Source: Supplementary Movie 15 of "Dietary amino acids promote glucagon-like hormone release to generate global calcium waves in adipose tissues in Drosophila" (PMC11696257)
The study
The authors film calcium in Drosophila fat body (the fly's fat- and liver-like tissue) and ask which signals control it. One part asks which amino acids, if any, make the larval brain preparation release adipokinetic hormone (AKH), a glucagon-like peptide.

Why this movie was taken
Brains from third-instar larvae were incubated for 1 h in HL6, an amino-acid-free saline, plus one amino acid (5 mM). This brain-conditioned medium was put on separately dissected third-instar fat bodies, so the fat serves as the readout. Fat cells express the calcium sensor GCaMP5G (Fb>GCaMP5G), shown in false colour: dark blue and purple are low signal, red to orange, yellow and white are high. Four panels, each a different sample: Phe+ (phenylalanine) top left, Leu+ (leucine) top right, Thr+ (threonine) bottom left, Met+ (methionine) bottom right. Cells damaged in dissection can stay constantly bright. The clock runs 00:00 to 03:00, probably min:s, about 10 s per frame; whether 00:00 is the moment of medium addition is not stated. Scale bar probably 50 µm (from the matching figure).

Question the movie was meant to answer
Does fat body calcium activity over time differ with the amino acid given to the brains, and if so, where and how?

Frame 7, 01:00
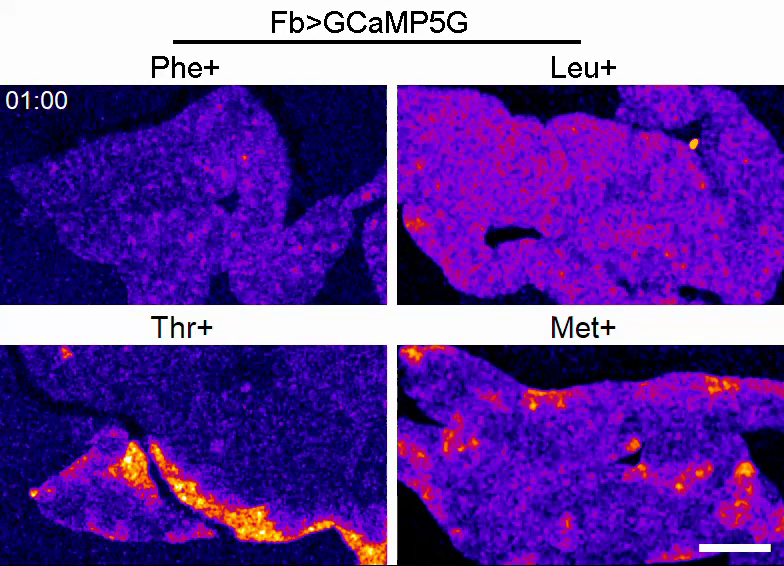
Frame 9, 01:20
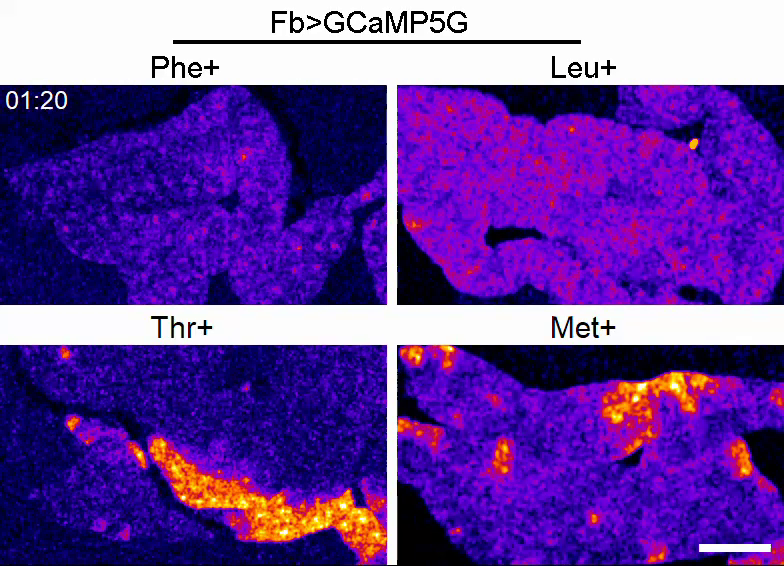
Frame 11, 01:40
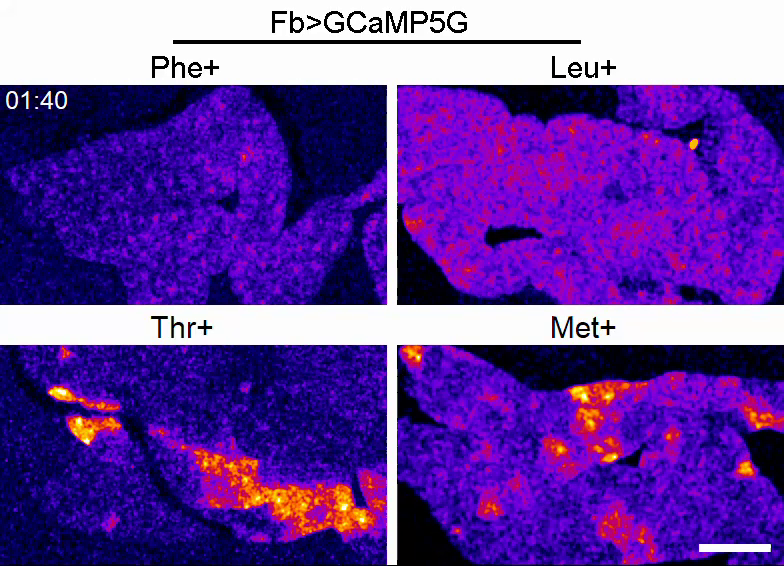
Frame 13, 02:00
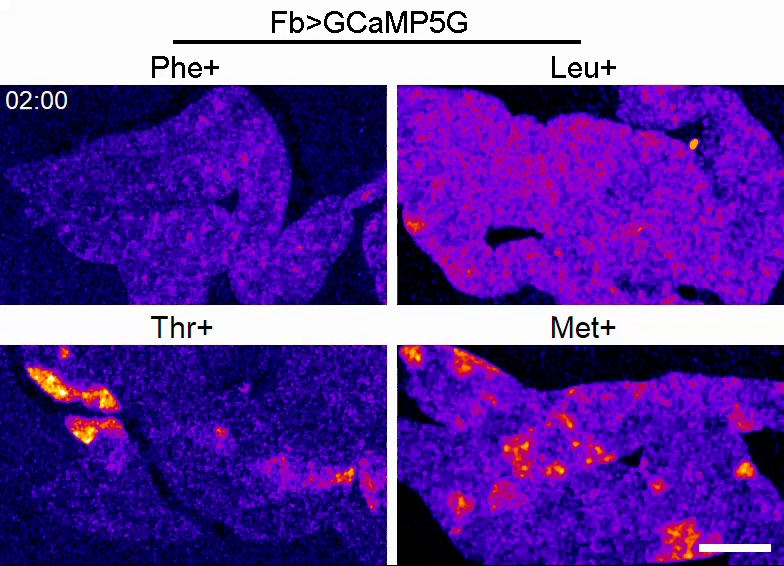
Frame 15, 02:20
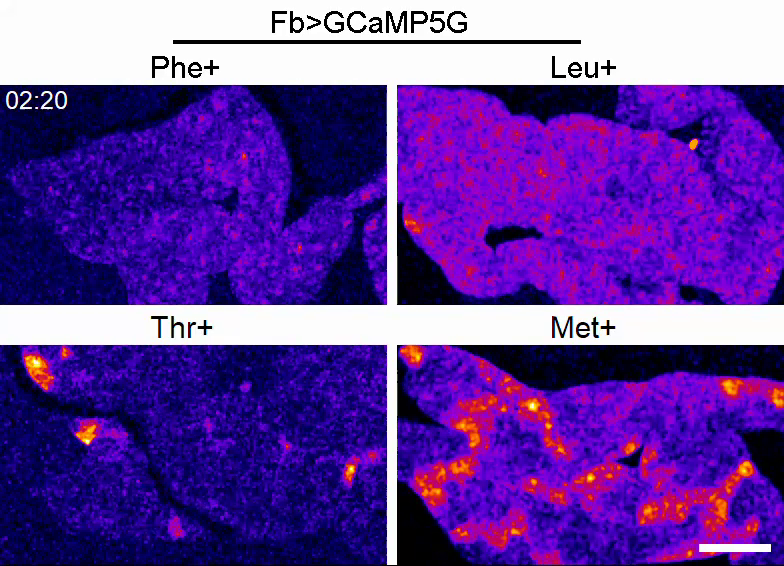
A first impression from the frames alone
Active stretches on the two sides of the gap end at the same position. Seen: from 01:40 to 02:00 the lobe focus and the sheet strip across the gap both end at about the same point along the gap. Sheet margin between this strip and the tip of the older band stays mostly quiet, facing a rounded lobe cap that the first wave also spared. At 01:00-01:20 the tip of the older sheet band likewise lines up with the lobe's remaining gap-side patch. The notes record crossings but not this matching of extents. Inference: the pieces may be one folded or deeply joined tissue, or a short-range messenger may copy the pattern across the gap. Stimulus at the edge alone does not easily explain matched ends. One sample, one focal plane.

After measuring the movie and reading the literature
Calcium patches loosely mirror across a tissue gap
In one fly fat-tissue sample, calcium signals on a small lobe were followed about 10 to 40 seconds later by signals on the facing sheet, and the two sides shared one silent stretch only roughly, which is most simply explained, though not shown, by the pieces joining out of view.

The deciding tests, a z-stack with a membrane marker or separating the pieces, cannot be run on this file, and I did not measure the Inx2-knockdown panel of Movie 5. The cause is therefore untested.

In the threonine panel a small fat-body lobe faces a larger sheet across a narrow dark gap. The first reader saw activity on the two banks end at the same place. I straightened the gap and plotted both banks over time.

The matching is loose. Both banks share one silent stretch near the bend. Its lower ends agree within 5 µm, its upper ends only to 9-17 µm, and at the lowest of four thresholds the lobe has no silent stretch. The outer end fails: the sheet strip runs about 54 µm past the lobe. Random placement matches as closely in 4-15% of cases. With one stretch in one sample, this is weak evidence.

The order in time is clearer. The lobe came first at 21 of 21 listed paired positions, by 10-37 s, but these belong to only two crossings. A third crossing, at one sheet site, had the same order. The banks correlate at 0.62, above any shift along the gap (0.49), with a broad peak. One sheet spot at frame 5 lit at the lower right edge, away from the gap, so not all sheet activity need come from the lobe.

Local anatomy can explain the silence: the gap is widest there, the lobe cap is constantly raised, and the sheet strip stops at a visible border. The simplest cause, which I infer, is that the pieces join outside the focal plane and pass the gap-junction-dependent local waves the authors describe. Larval fat body is described as a continuous monolayer.

Several results do not fit neatly. The second crossing enters the sheet beside a 10-12 µm gap, not at the narrowest place. Fitted spread was 0.5-2.2 µm/s, below the paper's figure of about 2.5. In Movie 2 both banks of a slit fired in 7 of 7 cycles, but their ends were unequal in all 7, the leading side varied, and the correlation only just passed its null. A diffusible signal remains possible; bath ATP did not trigger waves.

Fig. 8B prints a matching frame without comment. What is left as new is a description of one sample.

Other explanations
(1) Coincidence of cell-sized activity and local borders for the matched ends, about 20%. FOR: 1 silent stretch, 4-15% chance match, outer end fails, ends unequal in Movie 2. AGAINST: overall paired timing exceeds every along-gap shift.
(2) Independent edge-preferring response of each bank to AKH, about 14%. FOR: a separate sheet-edge spot at frame 5; AKH is in the bath; small active spots near later lobe foci precede medium addition. AGAINST: lobe first at 21 of 21 listed positions, though from only 2 crossings.
(3) Short-range extracellular messenger, about 10%. FOR: delay, silence at the widest gap, and second entry beside a 10-12 µm gap. AGAINST: bath ATP at 5 µM gave no waves, N = 3 fat bodies, other messengers untested; the sheet strip runs 54 µm past any facing lobe, which needs ordinary spread as well.
(4) Light spill or display artefact, about 1%. AGAINST: gap stays dark except at its narrowest places; banks peak at different times; no drift or repeats.

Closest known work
Nearest: PMC11696257 (source, passages opened): same tissue; ex vivo local waves start at random cells and spread through Inx2/Inx3. Left as new: only the description that, in this one sample, activity on two banks of a gap is ordered lobe first with a roughly shared silent stretch. 
PMC5640625 (passages opened): astrocyte waves use gap junctions nearby and extracellular ATP farther away, and its introduction cites spread without physical contact; different tissue and messenger. 
PMC12772501 (passages opened): larval fat body as a continuous monolayer; gives anatomy, not calcium across a gap. 
PMC12259129 (passages opened): ring canals join paired fat cells; a direct route, not across a gap. 
PMC4980486, PMC6180170: search listing only, not opened.

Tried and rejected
Exact matching of ends: rejected (upper ends 9-17 µm apart, outer end 54 µm; unequal in 7 of 7 Movie 2 cycles). Crossing only at in-plane narrowest places: not supported for the second crossing. Movie 2 as independent support for matched ends: withdrawn. A first Movie 2 slit trace wandered to the outer tissue edge and was discarded. Drift, repeated frames and light spill: checked and rejected.

